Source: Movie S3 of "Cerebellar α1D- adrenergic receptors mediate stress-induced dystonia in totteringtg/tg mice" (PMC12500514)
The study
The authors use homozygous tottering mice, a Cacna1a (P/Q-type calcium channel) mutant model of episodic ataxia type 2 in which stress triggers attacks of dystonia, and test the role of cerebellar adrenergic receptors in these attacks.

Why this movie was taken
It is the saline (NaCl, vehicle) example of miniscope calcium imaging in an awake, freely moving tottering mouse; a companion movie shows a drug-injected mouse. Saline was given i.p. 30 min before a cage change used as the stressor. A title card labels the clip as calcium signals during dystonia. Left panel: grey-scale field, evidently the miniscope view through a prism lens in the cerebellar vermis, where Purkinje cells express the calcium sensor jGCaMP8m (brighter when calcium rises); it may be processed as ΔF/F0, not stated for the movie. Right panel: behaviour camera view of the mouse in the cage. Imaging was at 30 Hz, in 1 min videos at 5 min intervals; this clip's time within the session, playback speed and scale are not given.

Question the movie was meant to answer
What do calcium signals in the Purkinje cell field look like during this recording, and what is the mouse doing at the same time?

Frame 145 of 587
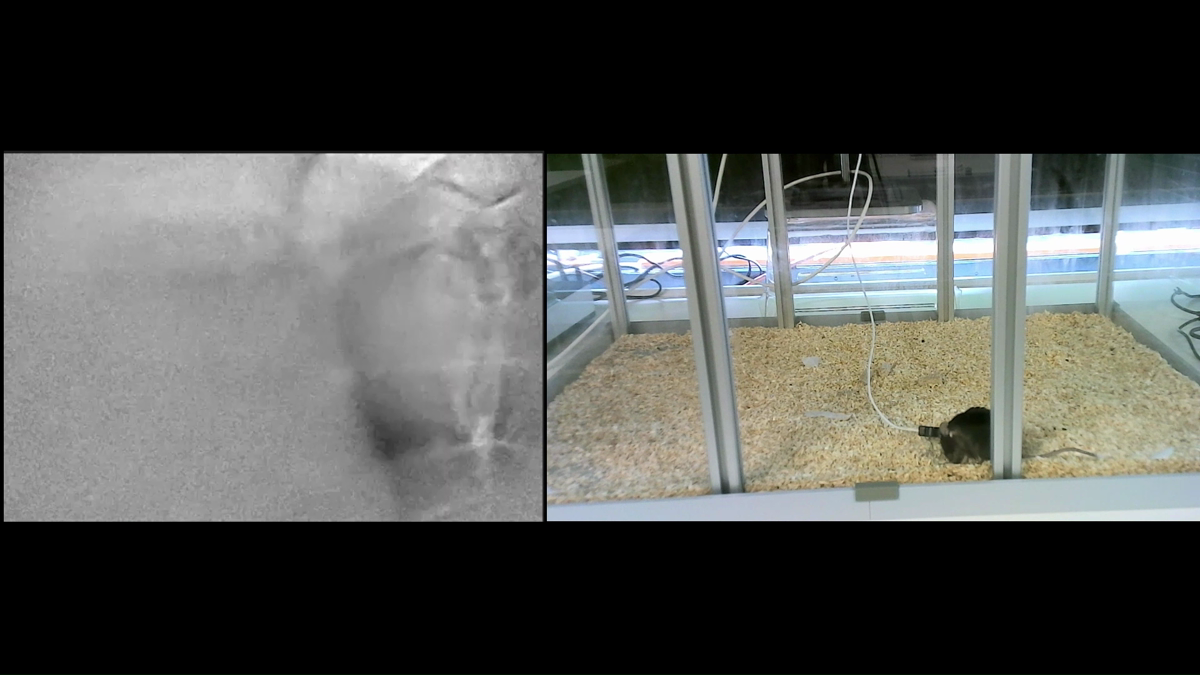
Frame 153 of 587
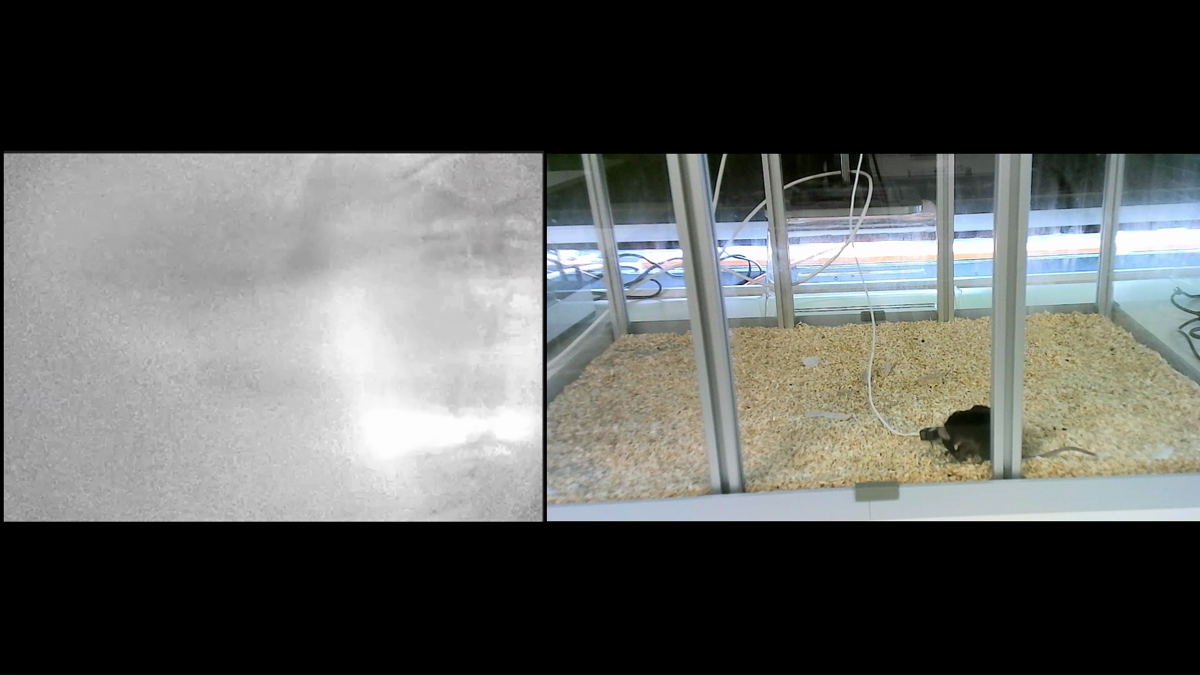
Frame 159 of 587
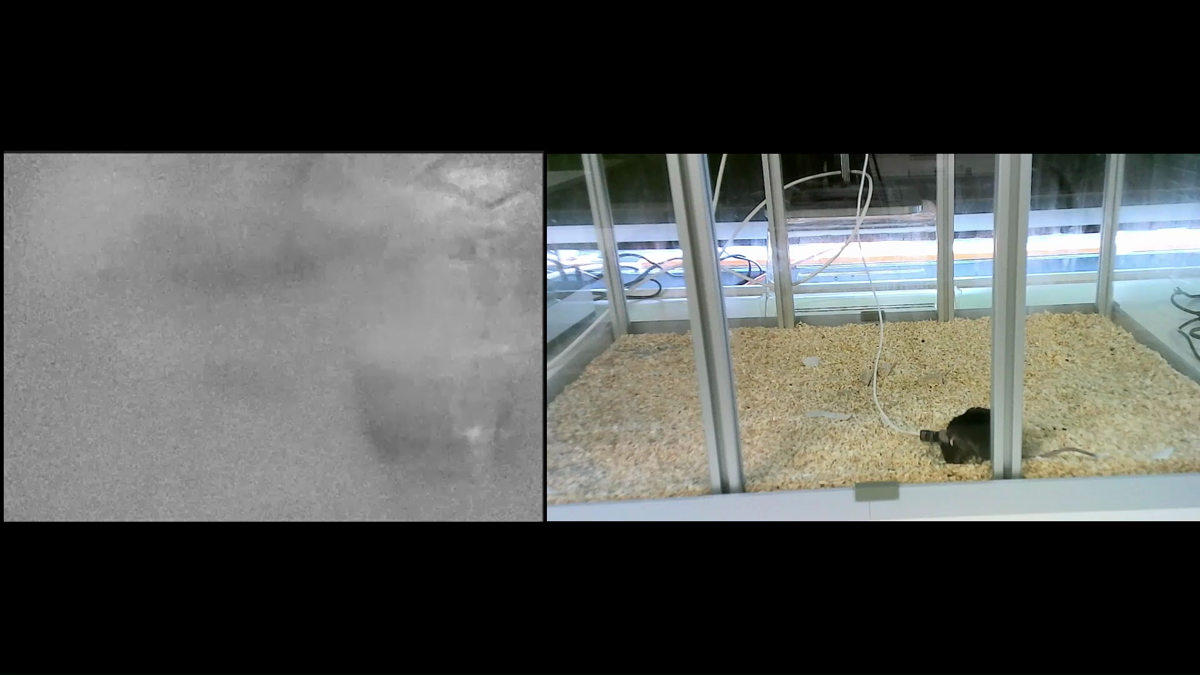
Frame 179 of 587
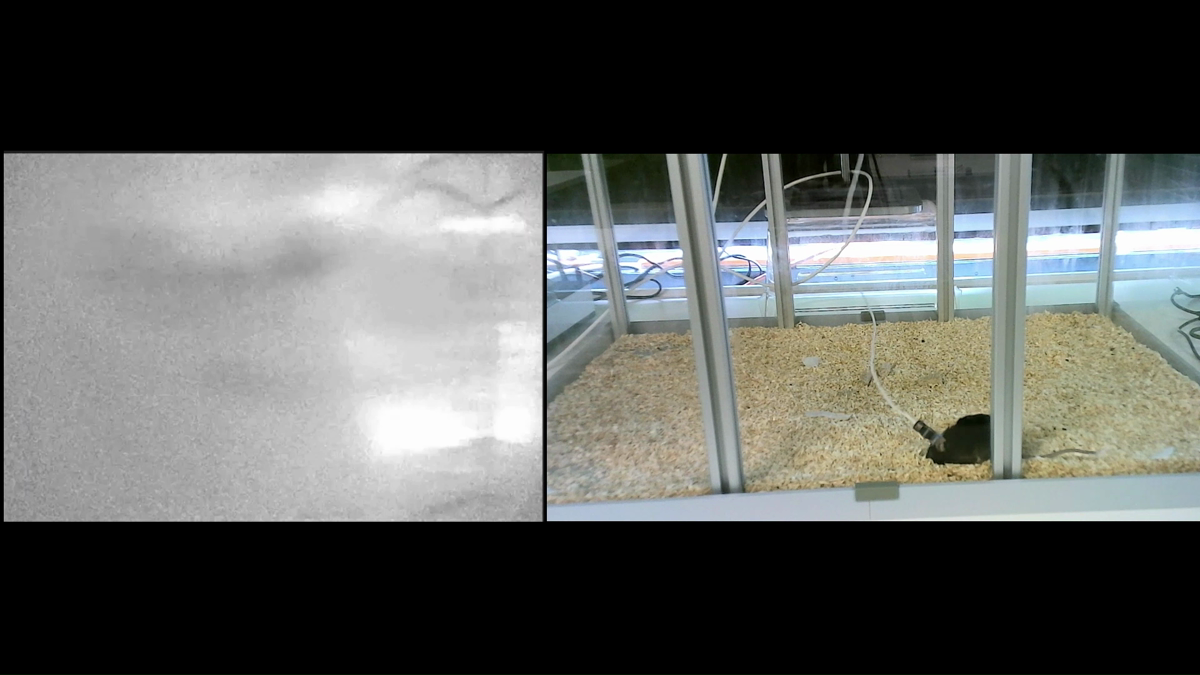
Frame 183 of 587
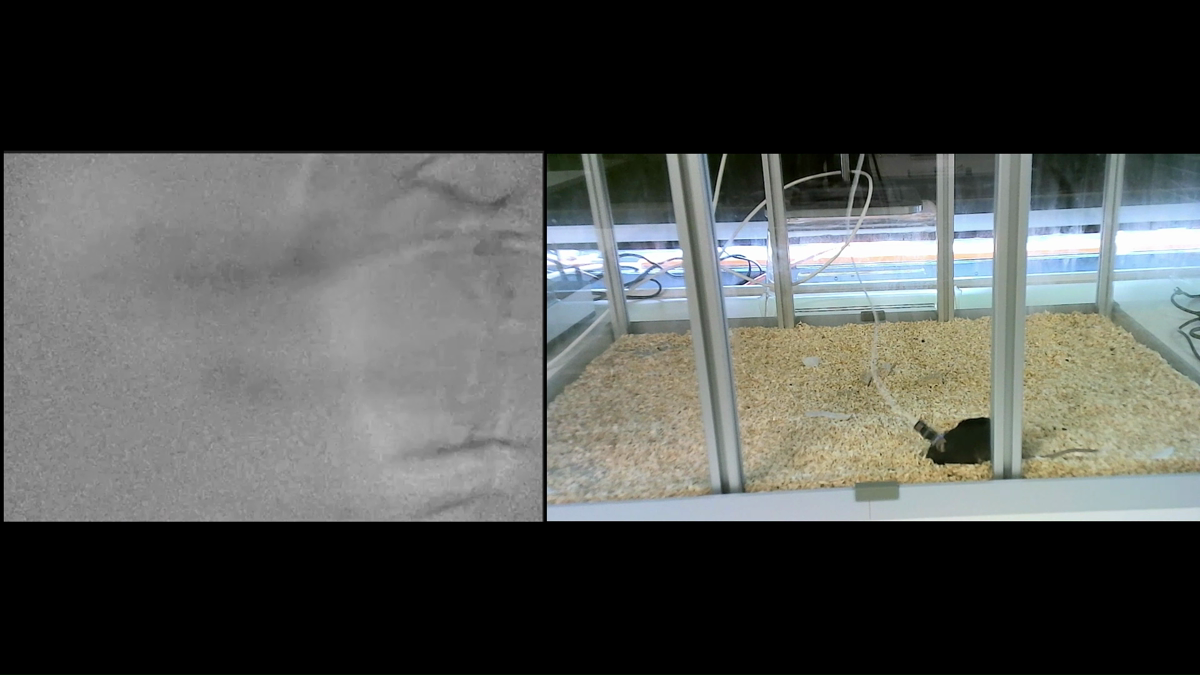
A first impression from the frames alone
Same strips of Purkinje cells switch between firing alone, alternating, and firing together across a quiet strip. Frames: the lower zone saturates alone up to a nearly fixed border (235, 571). It alternates with the upper zone (176-178, 240) and surges with separated or adjacent zones (299, 365, 506, 580). In 299 a quieter strip remains between two bright groups, so one spreading wave or scattered light is a poor explanation. Known: Purkinje microzones share climbing fibre input from coupled olivary neurons. Inference: olivary coupling or nuclear feedback may switch between local and multi-zone synchrony during the attack. Spikes are not resolved and no non-attack baseline is shown.

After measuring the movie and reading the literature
Cerebellar strips flare in separate blocks during dystonia
In one recording of one mouse having a dystonic attack, strips of cerebellar Purkinje cell dendrites light up in at least two blocks that are tightly linked inside and only weakly linked to each other; switching between separate and joint firing modes was not shown.

What cannot be tested comes first. There is one recording of one mouse, no pre-attack clip of the same field, no zone marker and no stated plane orientation. So neither a link between zoning and the attack, nor an olivary cause, can be judged here.

Purkinje cells receive climbing fibres from small groups of coupled olivary neurons, so their dendrites tend to fire in blocks. The first reader saw such blocks and proposed that they switch between firing alone, alternating and firing together.

The blocks are there. With 44 repeated frames removed, rows within the lower block correlate at 0.86-0.88, while upper and lower rows correlate at about 0.10. Factorisation without supplied zones finds the same bands. The weakest link lies near row 314, at 321 and 306 in the two halves, and not on a vessel or the tissue outline. It is graded, and some surges fill only a nested core.

The named frames hold up: 571 is lower-only, 176 then 178 is upper then lower, and 299 and 506 are bright above and below a dim strip. In 580 the strip rises too.

Switching does not hold up. Separate blocks must sometimes coincide by chance. Seven of 32 lower peaks have an upper peak within one frame, against 6.4 expected, while the same test finds 16 of 32 against 4.0 inside the lower block. Joint frames with a quiet strip are at chance, and correlation does not wander more than expected.

Full independence is not shown either. Raw traces correlate across the border (0.33-0.42). Top-lower correlation stays positive under two of three background subtractions (0.19 and 0.24, against 0.01), and the largest surges cluster within two frames (7 of 17 against 2.5, p=0.010, one of 24 uncorrected tests). Small-event alternation exceeds chance. Coupling of 10-25% of events could escape the test. Weak shared drive or scattered light could explain these.

The only other calcium movie, after BMY-7378 without dystonia, lacks the border but shows a different field.

The paper's Fig. 6 plots pooled single-dendrite measures, and I found no zone or synchrony analysis in it; no supplementary figure legend describes calcium imaging. Stripe-restricted complex spike signals are documented in healthy behaving mice (PMC7773552), silent areas between active bands in anaesthetized vermis, and cross-compartment synchrony elsewhere.

I therefore read this as known cerebellar zoning in a new setting. What remains is modest: in this clip, activity is block-by-block rather than field-wide. Paired pre-attack and attack dendrite traces from the same field would test more.

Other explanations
(1) State switching by olivary coupling or nuclear feedback, the reader's reading: about 8%. For: clustering of the largest surges within 2 frames (7 of 17 vs 2.5, p=0.010), top-lower r=0.19, alternation excess for small events. Against: zero-to-one-frame coincidence, quiet-strip and windowed-correlation tests at chance, no lagged peak (p=0.14). Coupling of 10-25% could be missed. No mechanism can be tested here.
(2) Two folia or a lobule border rather than mediolateral microzones: about 15%. For: orientation unknown, round outline and vessels visible. Against: the border crosses the outline without a static edge.
(3) Motion, focus or display artefact: about 4% for the blocks, more for thin vessel edges. Against: |r| up to 0.14 with panel shift (registration usable in only 62% of frames, so a weak test) and up to 0.12 with mouse-view motion energy.
(4) One spreading wave or scattered light: about 3% as the whole account. Against: dim strip in 299 and 506, and weak cross-border correlation. Scatter does contribute: the left field covaries with every zone (r 0.66-0.87) and can explain part of the raw cross-border correlation.

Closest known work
NEAREST: PMC7773552 (opened at passages): two-photon in Crus I of behaving mice; spontaneous complex spike signals highly correlated within alternating parasagittal stripes about 333 um wide. Same block structure; healthy mice, another lobule. LEFT AS NEW: only the setting, one clip of a tottering mouse during an attack.
PMC6518203 (opened at passages): vermis lobules V/VI; spontaneous calcium events in sagittal bands with a silent middle area, close to the 'quiet strip'; anaesthetized, not dystonic.
PMC6844646 (opened at passages): climbing fibre signals separate at aldolase C borders; states complex spikes can be synchronised only within compartments laterally and across compartments medially, so both 'alone' and 'together' are known.
PMC3747314 (opened at passages): control-mouse synchrony falls off within about 200 um; GluD2 KO loses the border. Not tottering.
PMC10554815 (opened at passages): tottering attacks imaged in cerebral cortex; summarises Chen 2009 slow cerebellar oscillations (0.04-0.1 Hz) that propagate. Chen 2009 (PMC2637021) was not available, so any banding there is unchecked.
PMC6177005 (search result only): burst firing of tottering Purkinje cells during attacks; zones not checked.

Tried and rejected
Peak-order permutation gave 44 of 60 alternations (null 30.4), but that null ignores the minimum gap between same-zone peaks; a circular-shift null with varied thresholds removed the effect for large events. Left-field regression gave strong anticorrelation, judged over-subtraction because the left panel carries scattered zone signal. First registration failed; the second was usable in 62% of frames. The first NaCl/BMY comparison included the title fade and panel edge and was repeated without them. My first wording, 'largely independent', was narrowed after the background and threshold sweep. Zone width is not given in micrometres: the scale bar belongs to Fig. 6C, not to the clip.

